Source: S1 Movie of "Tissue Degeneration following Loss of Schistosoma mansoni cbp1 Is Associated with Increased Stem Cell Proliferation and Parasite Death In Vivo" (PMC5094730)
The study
The authors use RNA interference (RNAi) to lower cbp1, which encodes a homolog of the CBP/p300 transcriptional co-activators, in adult worms recovered from mice. They examine the worms' tissues, their stem cells (neoblasts) and their condition in culture.

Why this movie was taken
It records the behaviour of live male and female worms in a culture dish at various time points (days, D) after the first dsRNA treatment. Worms received control dsRNA (two bacterial genes) or cbp1 dsRNA, 30 µg/ml, replaced daily for 4 days. Some worms were also gamma-irradiated (100 Gy), which depletes neoblasts. The images are greyscale, with no fluorescent marker; worms appear dark on a lighter background. The file seems to be a series of clips; their order, and which treatment and day each shows, must come from any on-screen labels. The text discusses D8, D15 and D19. Many frames are repeats. Frame interval and scale are not stated.

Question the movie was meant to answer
How do the posture, movement, pairing and attachment to the dish of control and cbp1 RNAi worms compare over days in culture, and does irradiation make a difference?

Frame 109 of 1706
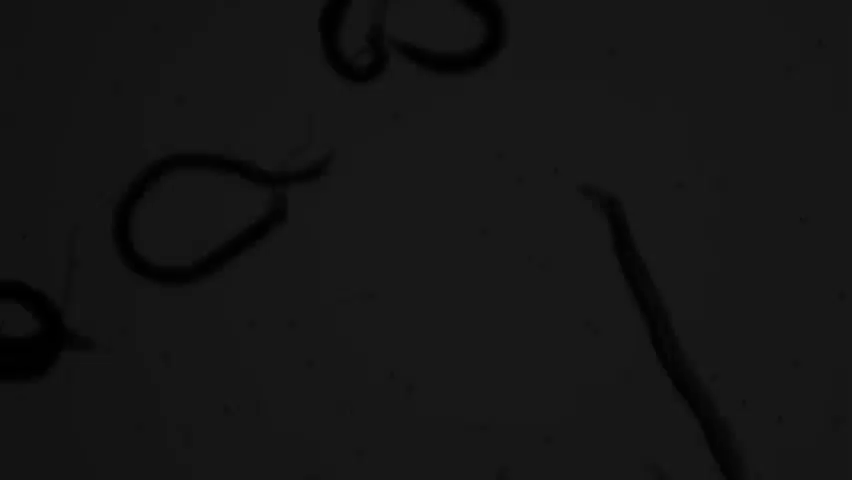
Adult *Schistosoma mansoni* live in the host's veins, where body-wall muscle under nervous control bends and stretches them while oral and ventral suckers grip the vessel wall, or here the dish. A broad male normally folds his body into a gynaecophoral canal that holds a slender female. A syncytial tegument covers each worm; because its nuclei cannot divide, neoblast progeny must renew it. CBP/p300 proteins acetylate histones and help activate transcription, so losing cbp1 could affect many tissues, stem cells included. The clips test whether cbp1 RNAi erodes posture, movement, pairing and grip. Irradiation asks whether losing neoblasts changes that outcome: if irradiated controls stay healthy, stem-cell loss alone would not explain a decline.

At this moment the worms hold varied postures. One bends into a teardrop loop with its two ends close together, others at the edges of the view are also curved, and one lies nearly straight with a narrow, bent tip. The loops probably reflect uneven contraction of body-wall muscle, but a still cannot separate active bending from a passive resting shape. Sex, pairing and sucker attachment are not resolved either, and the faint threads beside some worms are ambiguous. No legible label identifies treatment or day, so this frame sets no baseline for either group.

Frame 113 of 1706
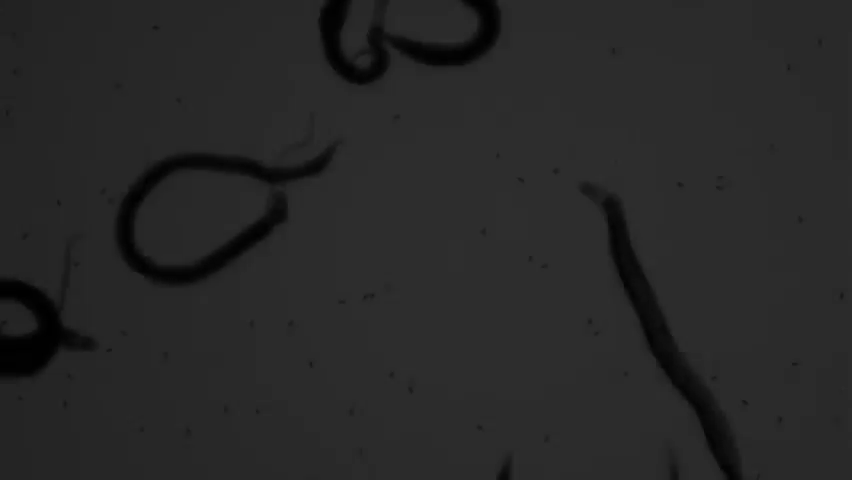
The worms largely hold their postures over these few frames, with at most small adjustments by the body-wall muscle. The looped worm's tapered free end reaches slightly farther while the rest of its loop stays nearly fixed, and the worm at the upper edge seems to curl its hooked end more tightly. Local contraction and stretching could do this without moving the whole body, but the clip is still brightening from black, so part of the apparent change may be thin tissue becoming visible. The same caution applies to two pointed tips now seen at the lower edge, which could be worm ends moving in.

The nearly straight worm now shows a narrow, bent end stepping abruptly to a broader trunk. This fits a male's forebody ahead of the ventral sucker and gynaecophoral canal, though neither is resolved. With no label and so short an interval, stillness here is not evidence of paralysis or of a cbp1 effect.

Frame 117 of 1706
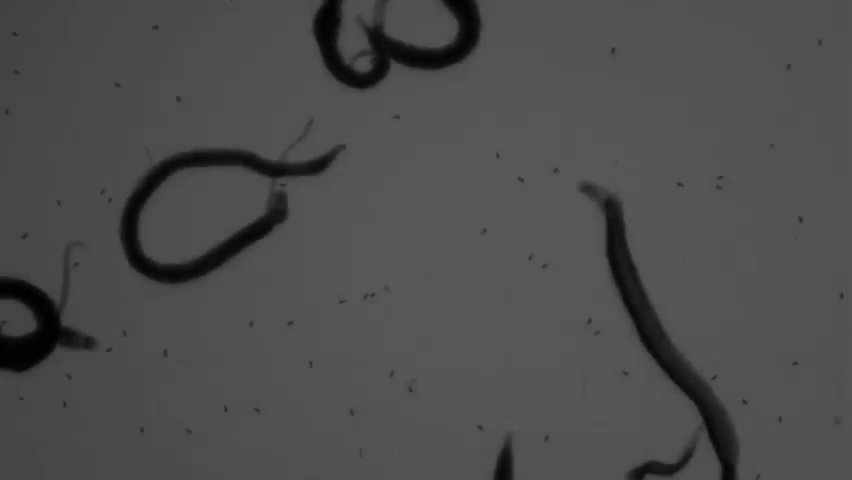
The worms are actively bending and extending, because their outlines shift while the specks on the dish stay put. The nearly straight worm's rear trunk bows into a deeper curve while its narrow front end stays almost fixed, as expected if longitudinal muscle shortens more on one side. The top worm draws its right-hand loop inward. At the lower edge, one pointed end advances. A slender, wavy tip also comes into view against the straight worm's flank and is probably its own tail doubled back, so the caution that the two tips might only be emerging from the dark can be dropped.

The faint threads now look like tapered body ends: the one beside the left worm has a hooked tip, and the looped worm's has straightened. They are probably the thin front ends of females held in males' gynaecophoral canals, though the canals are not resolved. If so, these worms are paired and have working muscle, but treatment and day remain unlabelled, and grip on the dish cannot be judged.

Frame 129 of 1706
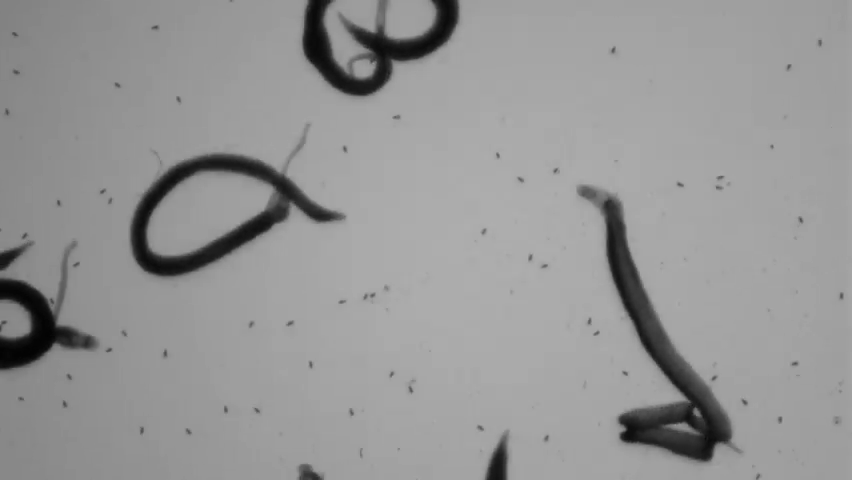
The worms bend and shorten their hind bodies while their front ends stay put, as expected if the suckers hold the dish and the trunk muscles work against that anchor. The looped worm sweeps its tapered rear steadily across its own forebody, yet its blunt head hardly moves. The straight worm's head is equally fixed while its rear is drawn up into view and folded into a tight zigzag, probably through longitudinal muscle shortening and one-sided contraction at the folds; its slender tail tip slips behind the trunk as the folds close.

The top worm also shifts its coils and extends its pointed end, and other tips enter at the edges. The thin processes beside the males' heads persist and straighten slightly, which still fits paired females. Grip can now be inferred, although the suckers are unresolved and a passive resting head is possible. These animals have vigorous muscle, but no label yet gives treatment or day.

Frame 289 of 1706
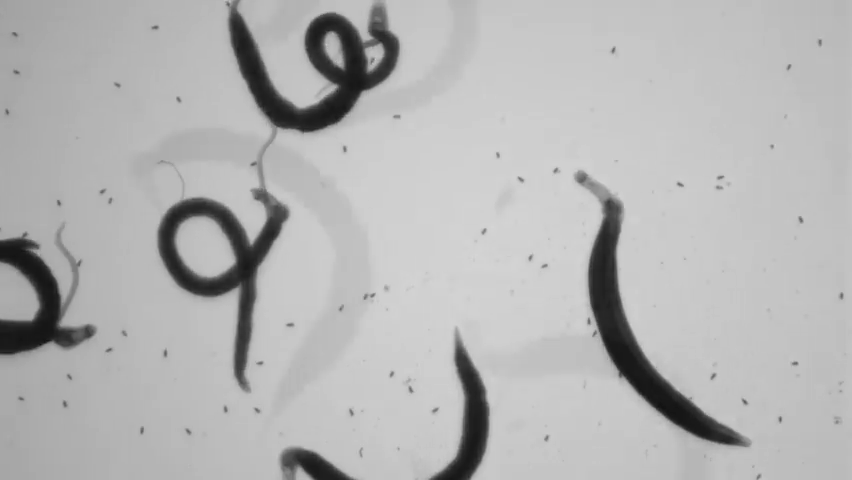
The label now identifies these worms as Control(RNAi) at D2, which supplies the baseline: two days after the first control dsRNA, their muscles, grip and pairing all appear intact. The looped male swings his pale forebody through a wide arc and back while its junction with the trunk shifts by no more than about a quarter of a body width. The ventral sucker sits near that junction, so it is probably the main anchor, leaving the oral end free to probe.

From the same junction a slender body reaches out, its tip free at first, and undulates independently of him, which strengthens the case for a female in his canal. Behind the anchor his trunk narrows to a tight loop and then reopens into a wide ring while his tail swings across. The upper male opens into a broad arc, closes it into a ring and later unrolls his tail again. The nearly straight worm unfolds its zigzag fairly quickly and then holds a smooth arc, its front equally steady. Contraction is therefore reversible rather than a fixed cramp. That worm shows no obvious partner. The pale arcs across the dish belong to the next clip fading in, not to new worms.

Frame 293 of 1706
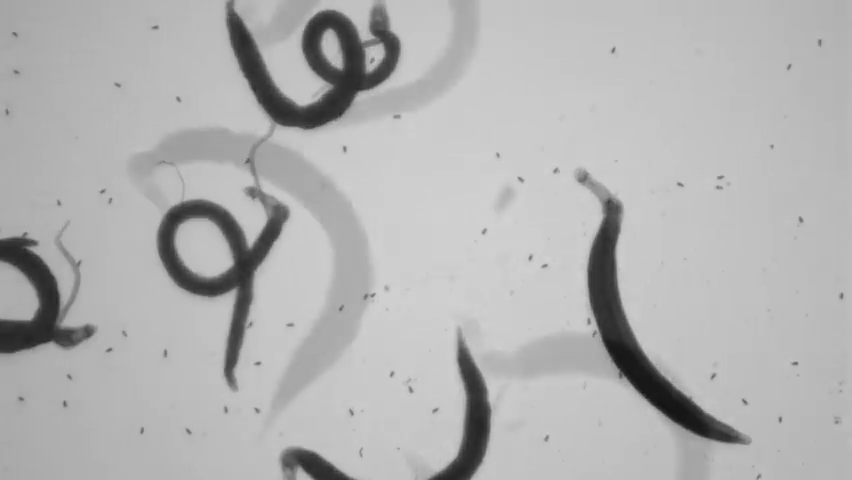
The control D2 worms keep making small, local muscle movements as the clip ends, and the baseline of intact muscle and apparent anchorage is unchanged. The looped male's tail drifts slightly to one side while his coil and the junction near the presumed ventral sucker barely move. This fits one-sided contraction of the hind longitudinal muscle, with the trunk in front held in sustained tone. His pale forebody shifts only slightly at its tip.

The slender body beside him bows into a sharper bend while he stays put, so it is still moving independently, as a female would. Its far end now overlaps the margin of the upper male, who has moved down over it. Earlier that end was free while the base stayed at the looped male's junction, so he is the likelier holder. The straight worm keeps its smooth arc, probably a pause, since it unfolded actively earlier.

The broad, pale worms belong to the clip dissolving in and cannot be compared until a label identifies them.

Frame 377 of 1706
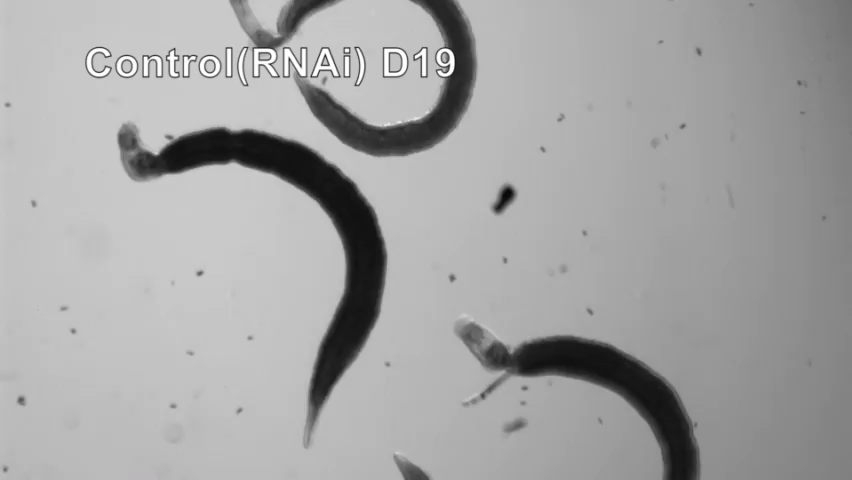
Control worms keep working muscle and apparent grip at D19, 19 days after the first control dsRNA, so time in culture alone has not visibly disabled them. The male on the left swings his pale forebody from pointing back beneath him, through a shortened phase, to extending the opposite way, while its junction with the trunk barely shifts. This supports the ventral sucker as his anchor, with longitudinal muscle probably shortening and bending the forebody and circular muscle helping to re-extend it. His tail drifts steadily to one side. The upper worm's tail is nearly still at first, then curls quickly inward, as expected from one-sided contraction.

The third worm, a male, hardly moves, but the slender process at his junction may be the front of a female in his canal, so pairing probably persists in at least one worm. These worms look broader and less coiled than at D2, but magnification may differ and nothing shows they are the same individuals, so I would not infer growth or relaxation.

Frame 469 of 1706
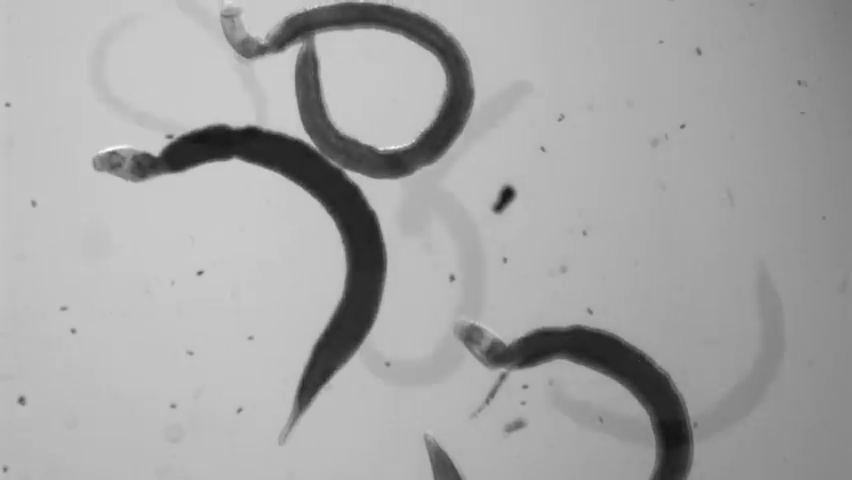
The control worms at D19 are still moving their bodies in reversible cycles, so 19 days in culture has not visibly weakened the muscle. The upper worm first draws its loop up and away from the left male. It then lowers the loop until it touches his trunk, and its tail tucks in against its own front trunk. Longitudinal muscle probably shortens the loop, and circular muscle and body turgor could re-extend it. As the loop is drawn up, its junction slides abruptly by about a body width and then stays nearly still, as if the sucker let go and gripped again. A single slip therefore does not by itself mean failed grip.

The left male's hind end shortens slightly and then stretches again. His forebody stays upright for most of this time, then extends outward quickly near the end, while the junction behind it barely moves. This again fits ventral-sucker anchorage with oral-end probing.

The third male, nearly still before, arches his front trunk slightly. The slender process beside him swings downward, consistent with a live female's front end, though he could be moving it. The faint extra worms belong to the next clip.

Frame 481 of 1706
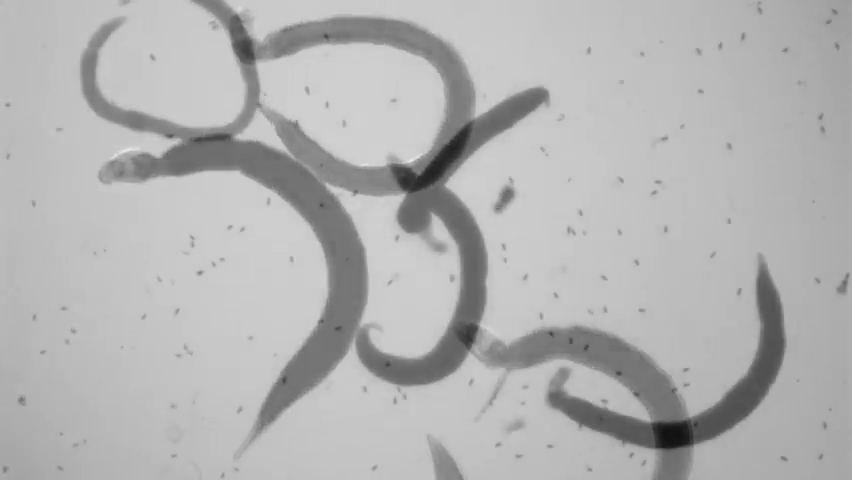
Control worms are still moving on their own as the D19 clip fades, which supports sustained muscle function. The upper worm frees its tail, earlier tucked against its front trunk, and swings the tip outward while the top of its loop stays in place. The left male moves his hind trunk toward the inside of his curve and draws the tail into a longer taper, as one-sided longitudinal contraction combined with circular-muscle tone could do. His forebody and the third male barely change.

The incoming worms have no readable label yet. One is a slender open loop, probably a female without a male. Two robust worms, probably males, cross near their fronts: one has a hooked tail, the other a straight rear arm, and a pale forebody emerges on each side of the crossing. The arm extends slightly, so at least one probably moves. The many small, similar ovals around them could be eggs laid in culture, though debris is possible. Dark crossings between the two clips are overlaid images, not contact or pairing.

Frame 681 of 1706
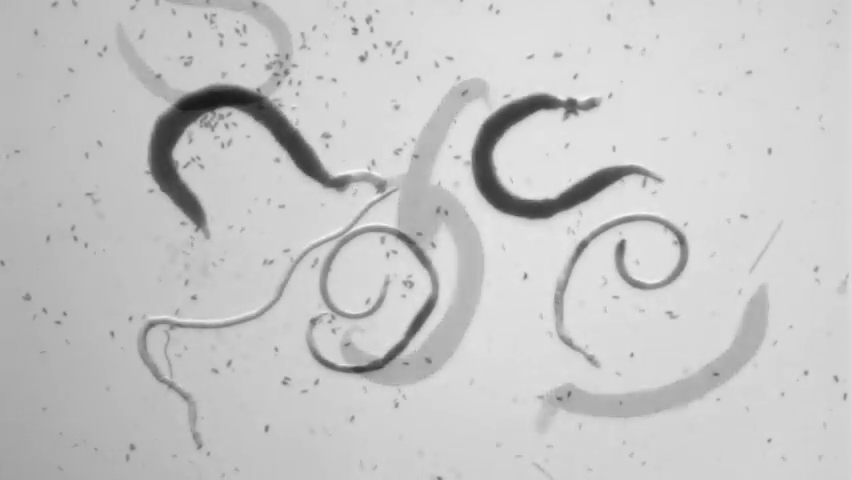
Two days after cbp1 dsRNA began, worms labelled cbp1(RNAi) D2 still have working muscle, so knockdown has caused no obvious early paralysis. The lower male shortens his forebody to a stub, raises it, then swings it to the opposite side and extends it. Meanwhile his junction with the trunk shifts by only about a fifth of a body width, as steady as in the controls, again fitting ventral-sucker anchorage. His trunk steadily opens from a deep curve to nearly straight, probably as one-sided longitudinal contraction eases. The slender loop also changes shape and slides toward the margin.

The two robust worms stay crossed. One draws back its pale forebody and slowly turns its rear arm, while the other keeps its hooked tail and wide curve. No slender partner emerges from either, so pairing is uncertain here.

The next clip, still unlabelled, shows slender worms, probably females, lying outside robust males, two of them curled into spirals. They look unpaired, but treatment, day and cause remain unknown.

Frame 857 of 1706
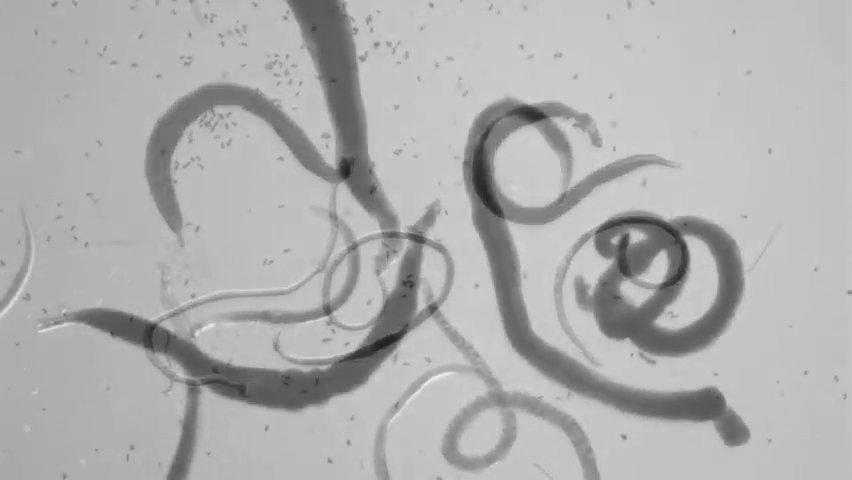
The label resolves the unpaired worms: they are cbp1(RNAi) at D8, and their muscles still contract even though the sexes now lie apart. The left male curls his pale forebody down, extends it, then shortens and flips it upward. As the forebody shortens, his junction with the trunk is dragged back by about a body width and then returns, several times farther than in most control males. His ventral sucker is therefore probably holding poorly or letting go, although a control also slipped once. His dark trunk changes little. The right male gradually tucks his front end inward while its base shifts by about half a body width, and his tail lifts and then settles back.

The long, pale female first straightens, then arches her upper end toward the left male's head and swings her lower end aside. The two coiled females hold their spirals, with only slight end movements; this could be sustained longitudinal-muscle tone, reduced activity or simply rest. All three females remain outside males, consistent with lost pairing, but no separation was seen and no D8 control has yet been shown.

The next, unlabelled clip contributes robust worms, one tightly coiled; their crossings with these worms are overlaid clips, not pairing.

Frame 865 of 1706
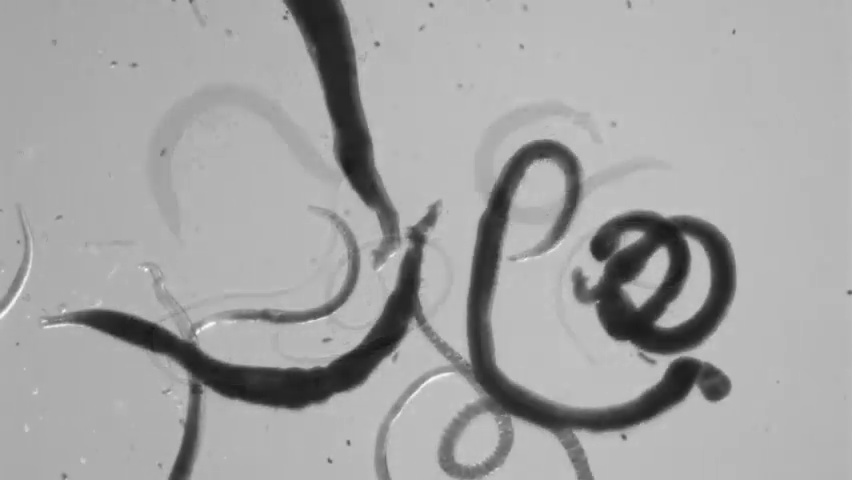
One male in the incoming, still unlabelled clip is bending along his whole length, so his muscle clearly works, but his treatment and day remain unknown. He draws his tail loop downward and swings its tip steadily toward his own trunk, while his lower trunk deepens its curve and lifts his blunt front end. One-sided longitudinal-muscle shortening could do this. Because his front end moves with the trunk, firm sucker anchorage there seems less certain than in the earlier males.

The coiled male and the male lying across the slender worms hardly change. Their stillness may be sustained tone or rest, and is too brief to read as paralysis.

Slender worms, probably females, cross or emerge beside that second male. One forms a banded loop that shifts slightly, and its bands may be gut contents or body folds. The contact could be pairing, but no canal is resolved and simple overlap remains possible. The fading coils are the cbp1(RNAi) D8 worms.

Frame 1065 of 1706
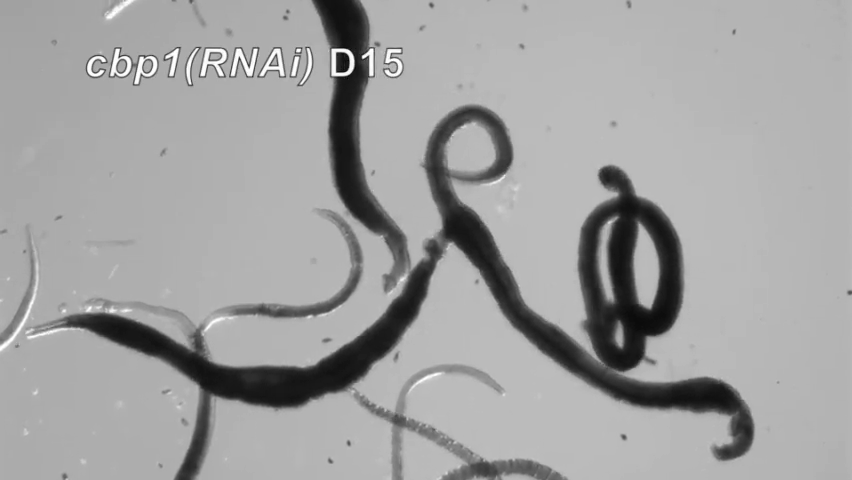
These males are cbp1(RNAi) at D15, and their muscles still work, but their grip on the dish now looks weak. The male that bent along his whole length first narrows his tail loop. He then straightens his trunk from a deep C and rolls his tail into a ring, while his whole body drifts and his curled front end slides by more than two body widths. With firm ventral-sucker anchorage, as inferred in controls, that region should have stayed nearly fixed. He is not alone: the male entering at the upper edge sways his ragged front end by more than one body width, and the lower male's front shifts by about one. Weak suckers or poor muscle coordination could explain this. Voluntary release is possible but less likely in three males at once.

The coiled male is not paralysed: he extends one end to his neighbour, withdraws it and turns it upward, tightening a smaller loop below, yet he stays knotted. The lower male's mid-trunk changes little while his narrow end reaches out.

The banded slender worm's end slips out from beneath that male and its loop opens, so simple overlap seems likelier than pairing. These worms look unpaired, whereas the D19 controls probably kept at least one pair.

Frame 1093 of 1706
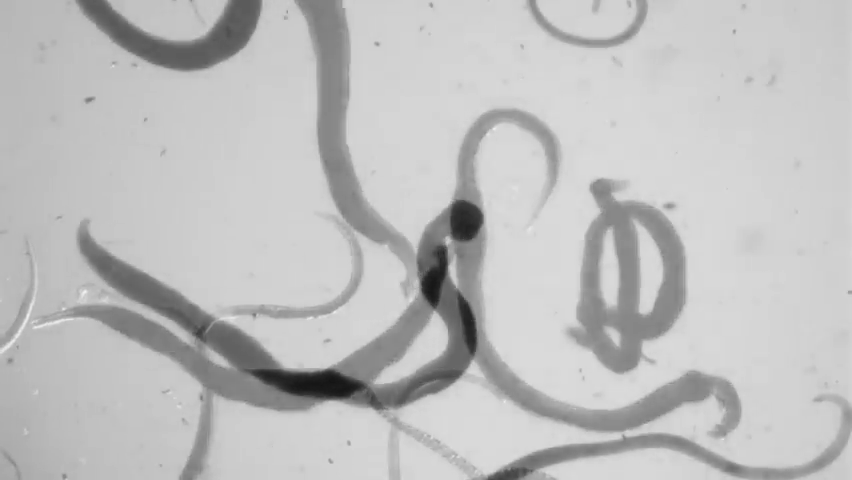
The cbp1(RNAi) D15 worms still have working muscle as their clip fades, and the male who drifted earlier now bends reversibly. He unrolls his tail from a closed ring into an open hook while his mid-trunk bows steadily away from the coiled male, probably as longitudinal muscle relaxes in the tail and shortens along one side of the trunk. His curled front end is carried along by nearly a body width in this short time. That is slower to notice than his earlier slide but still far more than most control males show, so weak grip remains the better reading.

The coiled male stays knotted but turns his free upper end outward, while the lower male and the slender worms barely move. Whether that reflects tone, weakness or rest remains open.

In the incoming unlabelled clip, a robust worm swings its blunt end sideways, so it is alive and contracting. A slender, probably female, worm lies apart; crossings with the D15 worms are overlaid clips, not contact.

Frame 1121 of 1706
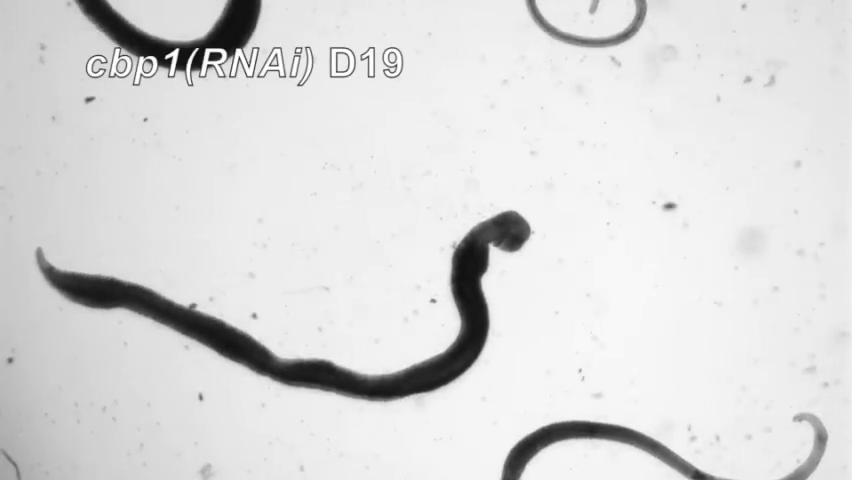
These worms are cbp1(RNAi) at D19. Muscle still contracts, but grip looks poor in the one male fully in view. He stretches slowly in both directions: his tail tip extends backward while his blunt front end slides the opposite way by more than a body width, fastest at first. The front junction, near the expected ventral sucker, travels with it, whereas in two of the three D19 control males it barely shifted and the third slipped only once. That makes firm anchorage unlikely here and supports the weak grip suspected at D15, though voluntary release is possible.

Circular muscle probably lengthens him by squeezing fluid and tissue along the body. A swelling forms just ahead of the tapering tail, and another shows at mid-trunk, suggesting uneven tone rather than a clear travelling wave. His forebody stays rounded and tucked, without the controls' wide probing.

The slender worm, probably female, lies apart and draws in her hooked end slightly; the worms at the edge barely move. No pair is visible, but few animals are fully in view.

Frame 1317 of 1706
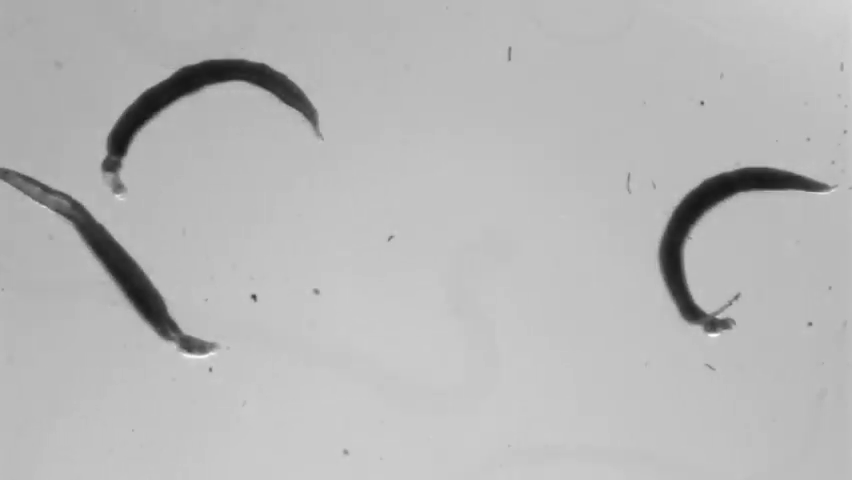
Muscle in the cbp1(RNAi) D19 worms still produces strong, reversible contractions, so their main deficit looks like poor grip, not paralysis. The male's tail curls inward into a hook, pauses, then closes into a small loop, as expected if longitudinal muscle shortens along one side. His front trunk swells, then slims again, probably through local shortening and re-extension, while the mid-trunk bump persists and may be a fixed fold. His forebody stays rounded and tucked as his front end swings inward and back out three times at nearly even intervals, travelling about three body widths in all and carrying the presumed ventral-sucker region with it. Such repeated swaying fits missing anchorage better than a single voluntary release would, and its regularity suggests that his nerves and muscle still generate a rhythm.

The male at the edge wrinkles his outline, then smooths it, so he contracts too. The slender worm's hooked end straightens upward, and she remains unpaired.

A new, unlabelled clip shows three robust worms with pale forebodies. One has a thin process at its front, possibly a female's end. Treatment, irradiation and grip cannot yet be judged.

